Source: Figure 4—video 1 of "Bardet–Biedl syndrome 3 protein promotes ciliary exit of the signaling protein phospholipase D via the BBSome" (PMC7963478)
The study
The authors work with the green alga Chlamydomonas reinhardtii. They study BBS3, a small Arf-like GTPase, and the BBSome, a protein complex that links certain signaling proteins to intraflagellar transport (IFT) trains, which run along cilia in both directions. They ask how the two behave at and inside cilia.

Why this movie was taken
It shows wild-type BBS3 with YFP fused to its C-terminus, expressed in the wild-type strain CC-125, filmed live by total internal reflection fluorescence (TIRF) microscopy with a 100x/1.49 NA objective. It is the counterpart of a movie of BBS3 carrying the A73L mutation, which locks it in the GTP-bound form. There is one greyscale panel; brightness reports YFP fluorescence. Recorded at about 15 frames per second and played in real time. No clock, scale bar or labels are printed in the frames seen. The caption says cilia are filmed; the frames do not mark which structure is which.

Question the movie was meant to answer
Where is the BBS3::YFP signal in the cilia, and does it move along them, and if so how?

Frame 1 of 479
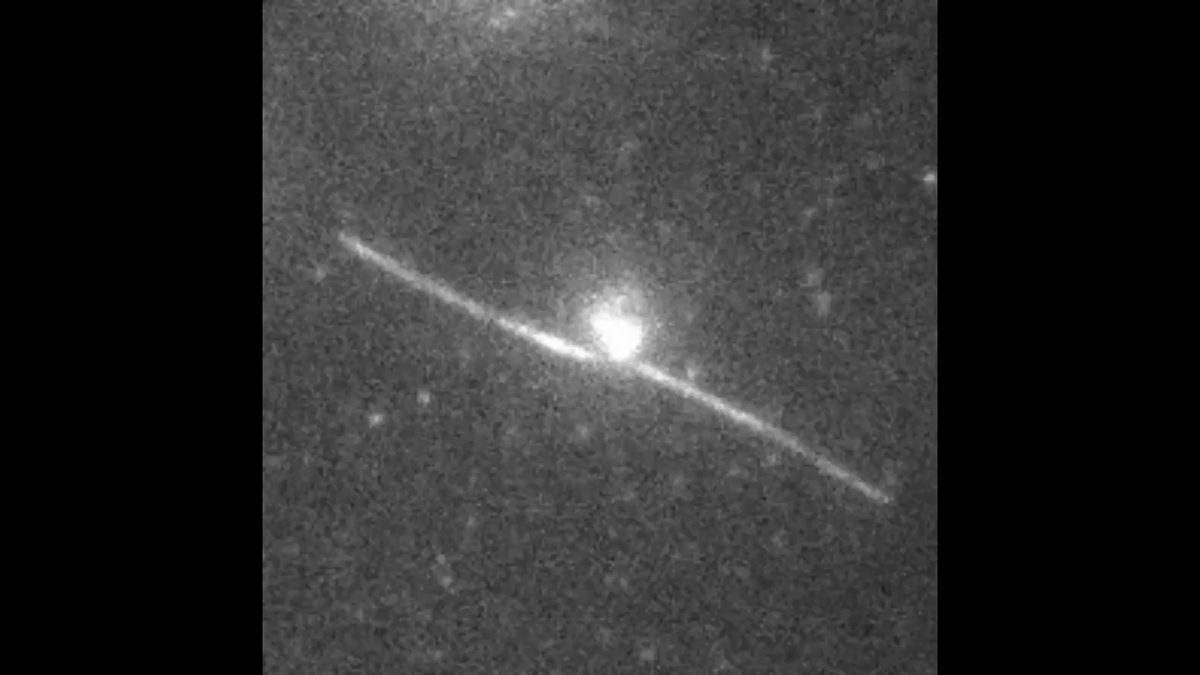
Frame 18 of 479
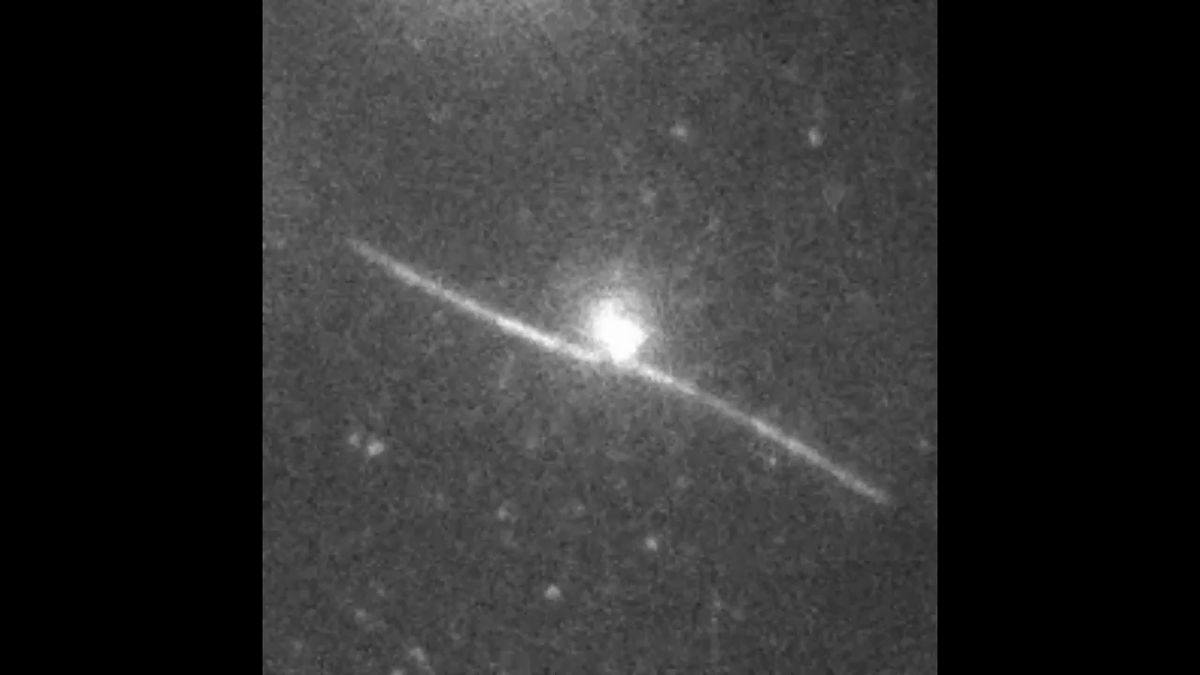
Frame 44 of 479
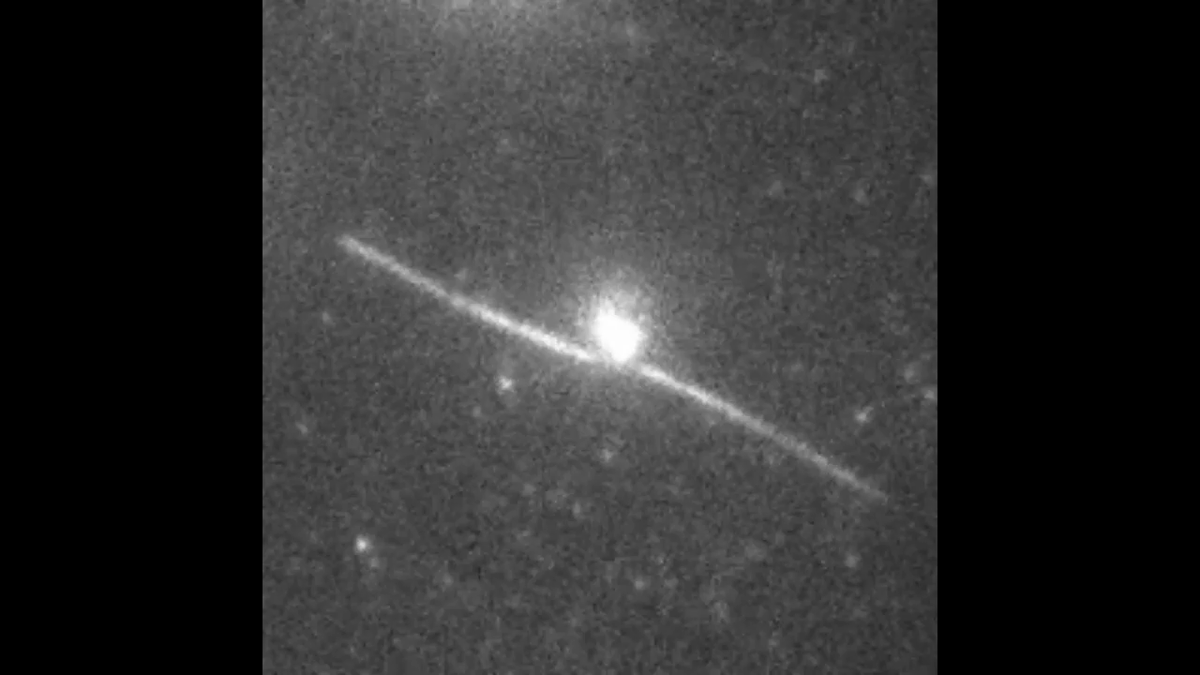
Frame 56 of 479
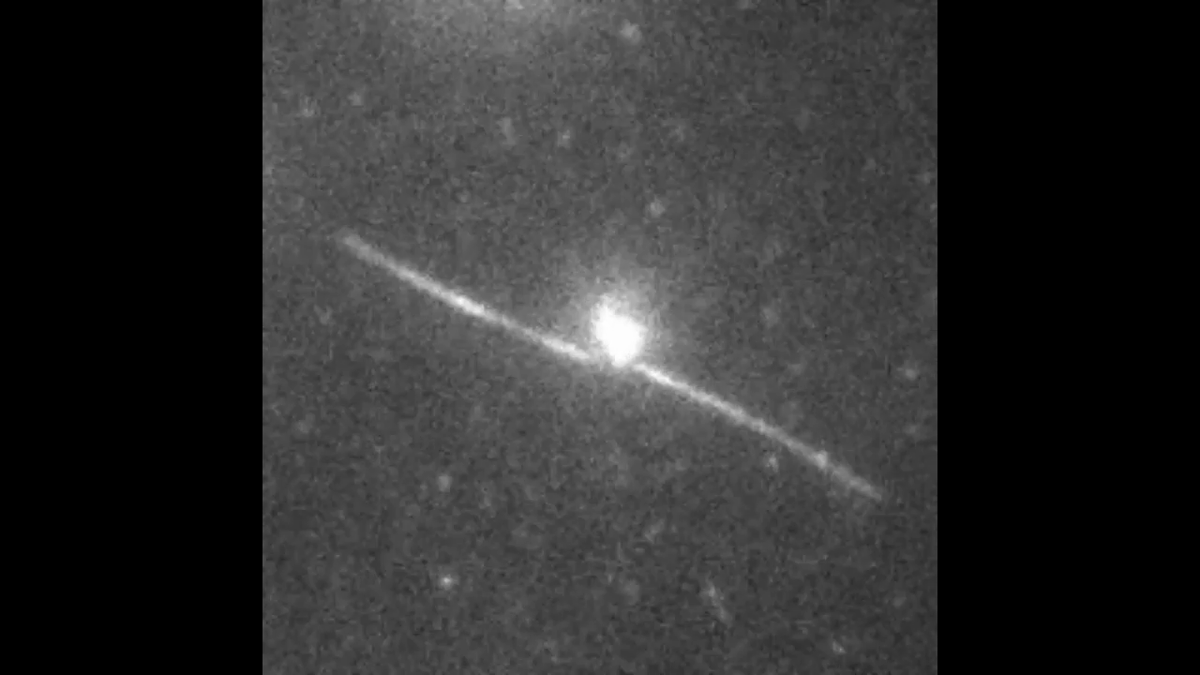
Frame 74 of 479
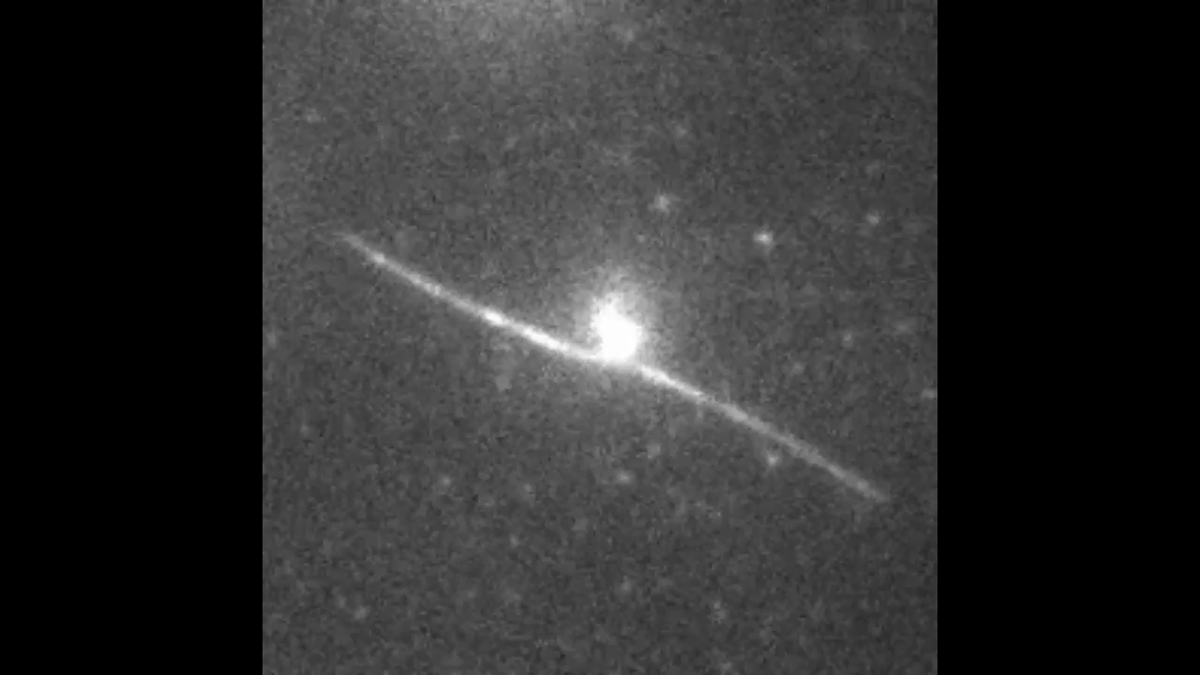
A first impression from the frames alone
Wild-type BBS3 fills both cilia as a fast-mixing pool, with no resolved IFT-like tracks and no lasting tip build-up. Seen: BBS3::YFP labels both cilia continuously in every sampled image. Micrometre-scale bright stretches appear in different places from one sheet image to the next (for example frames 1, 18, 56, 164, 376, 423 and 464), while the overall distribution persists. My notes found that the changes are undirected and mostly gone within one or two images. Established: an IFT train moves at about 2-3 µm/s and would give a persistent slanted track. Inference: most ciliary BBS3 is not on trains at any moment. It may enter and move by diffusion, and meet the BBSome inside the cilium or at the base rather than co-migrating with it. A minority on trains could be hidden under the pool.

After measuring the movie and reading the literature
BBS3 fills cilia without riding transport trains
In this movie a small regulatory protein, BBS3, is spread along both cilia of one green alga and shows no sign of travelling outward on the cell's transport trains, which is what the authors themselves report.

BBS3 is a small GTPase that helps the BBSome load membrane proteins for export from cilia. The BBSome rides IFT trains, so a natural question is whether BBS3 rides too. The first reader saw BBS3::YFP filling both cilia with no train-like tracks and no lasting tip build-up.

Two limits come first. My measurements failed to pick out the faint retrograde BBSome tracks that the eye can see in the control movie, so the backward direction rests on artificial tracks. And diffusion was not demonstrated; it cannot be tested here without photobleaching.

The observation itself holds in this cell, for 2 of 2 cilia. The movie is 240 unique images, each shown twice. Kymographs show an unbroken, flickering band without slanted lines. A velocity search gave scores of 1.3-1.5, no higher than a strip beside the cilium, against 8-10 for BBS5::YFP. An independent directional test agreed (p 0.83 and 0.27). Added trains carrying about 2% of the signal outward, or about 1.5% inward, would have been seen. The last micrometre is dimmer than the shaft, not brighter.

Across five BBS3 movies, one cell each, 10 of 10 cilia lack significant directed motion, and 2 of 2 BBS5 cilia have it outward. In two Figure 2 movies a slight outward excess in the velocity scores did not survive that test. Tips were dimmer in 8 of 8 YFP cilia; one of two GFP cilia had a slightly brighter end.

'Fast-mixing pool' goes further than the movie allows. Brightness changes fade within about one image, but the strip beside the cilium does much the same, and no single simulated diffusion rate fits. Stationary unevenness persists, and dominates the BBS3::GFP movie. Noise, height changes and a bound fraction may contribute.

The source paper already states the finding: BBS3::YFP is 'statically distributed', 'did not undergo IFT' and 'likely diffuses'. It prints this movie's kymogram in Figure 4C, with BBS5 as contrast in Figure 6F, and draws the same inference. Other ciliary proteins are known to diffuse, including kinesin-II and two receptors.

What remains new is a detection limit and a tip ratio. GTP-locked BBS3 sediments with the BBSome in extracts yet shows no trains in its one movie; the authors note that puzzle themselves. The result is sound and ordinary.

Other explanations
1. Largely immobile pool plus camera noise. For: stripes persist (CV 6-9%, r 0.84-0.88 in main; CV 26% and stationary score 2.6-3.1 in fig4 video 3); the authors call it 'statically distributed'; decay like the off-cilium strip. Against: on-cilium variance 6-8 times off-cilium (but shot noise scales too), and lowest three modes keep lag-1 correlation 0.35-0.54. About 0.25 as the main state; a mixed pool is likely.
2. Many weak or evenly packed trains merged into a band. For: even packing gives little contrast, and retrograde trains are poorly controlled. Against: at BBS5 frequency about 2% of signal would show. About 0.05.
3. Brightness changes caused by height movement in the TIRF field or by video compression. For: slow low modes, lag-1 correlation also off-cilium. Against: sideways movement explains almost nothing; height not testable. Probably contributes (about 0.5) but would not hide tracks.
4. Free or cleaved YFP. Fusion near 55 kDa in ciliary extract (Fig. 4B); BBS3-deltaN::YFP is absent from cilia (Fig. 3D, E), so entry depends on BBS3's N-terminus. Free YFP was not probed there. About 0.04.

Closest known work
Nearest: PMC7963478 (opened; source paper), same movie and same conclusion. Left as new: only a detection limit and a tip ratio.
PMC5662288 (opened by keyword; IFT at the Chlamydomonas tip): kinesin-II subunit KAP-GFP rides trains out, then diffuses back at 1.7-1.8 µm²/s, with background rising toward the tip. Same: diffuse pool in the same cilium. Differs: KAP also has clear anterograde tracks.
PMC3736543 (opened by keyword; SSTR3/Smo single molecules): membrane proteins mostly diffuse, under a third of time in active transport. Differs in protein and in mammalian cilia.
PMC4518664 (opened; abstract on IFT27/ARL6): ARL6 hyperaccumulates in cilia without IFT27; no motion measured in this system.
PMC5703605 (not opened; search abstract only): IFT25 needed to export the BBSome.

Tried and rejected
A diffusion coefficient from correlation width or mode decay: rejected, because the off-cilium strip behaves similarly and no single simulated value fits. The base-to-tip decline as a real gradient: rejected, because cell-body glow and TIRF angle could make it. A weak anterograde component, suggested by line scores of 1.4-1.6 in fig2 videos 1 and 2: tested in a check and not significant in any cilium (p 0.18-0.97), though up to about 2% of signal is not excluded there. A retrograde positive control from BBS5 failed in checks, probably because the bright anterograde tracks dominate. A check failed and was rerun as a check.

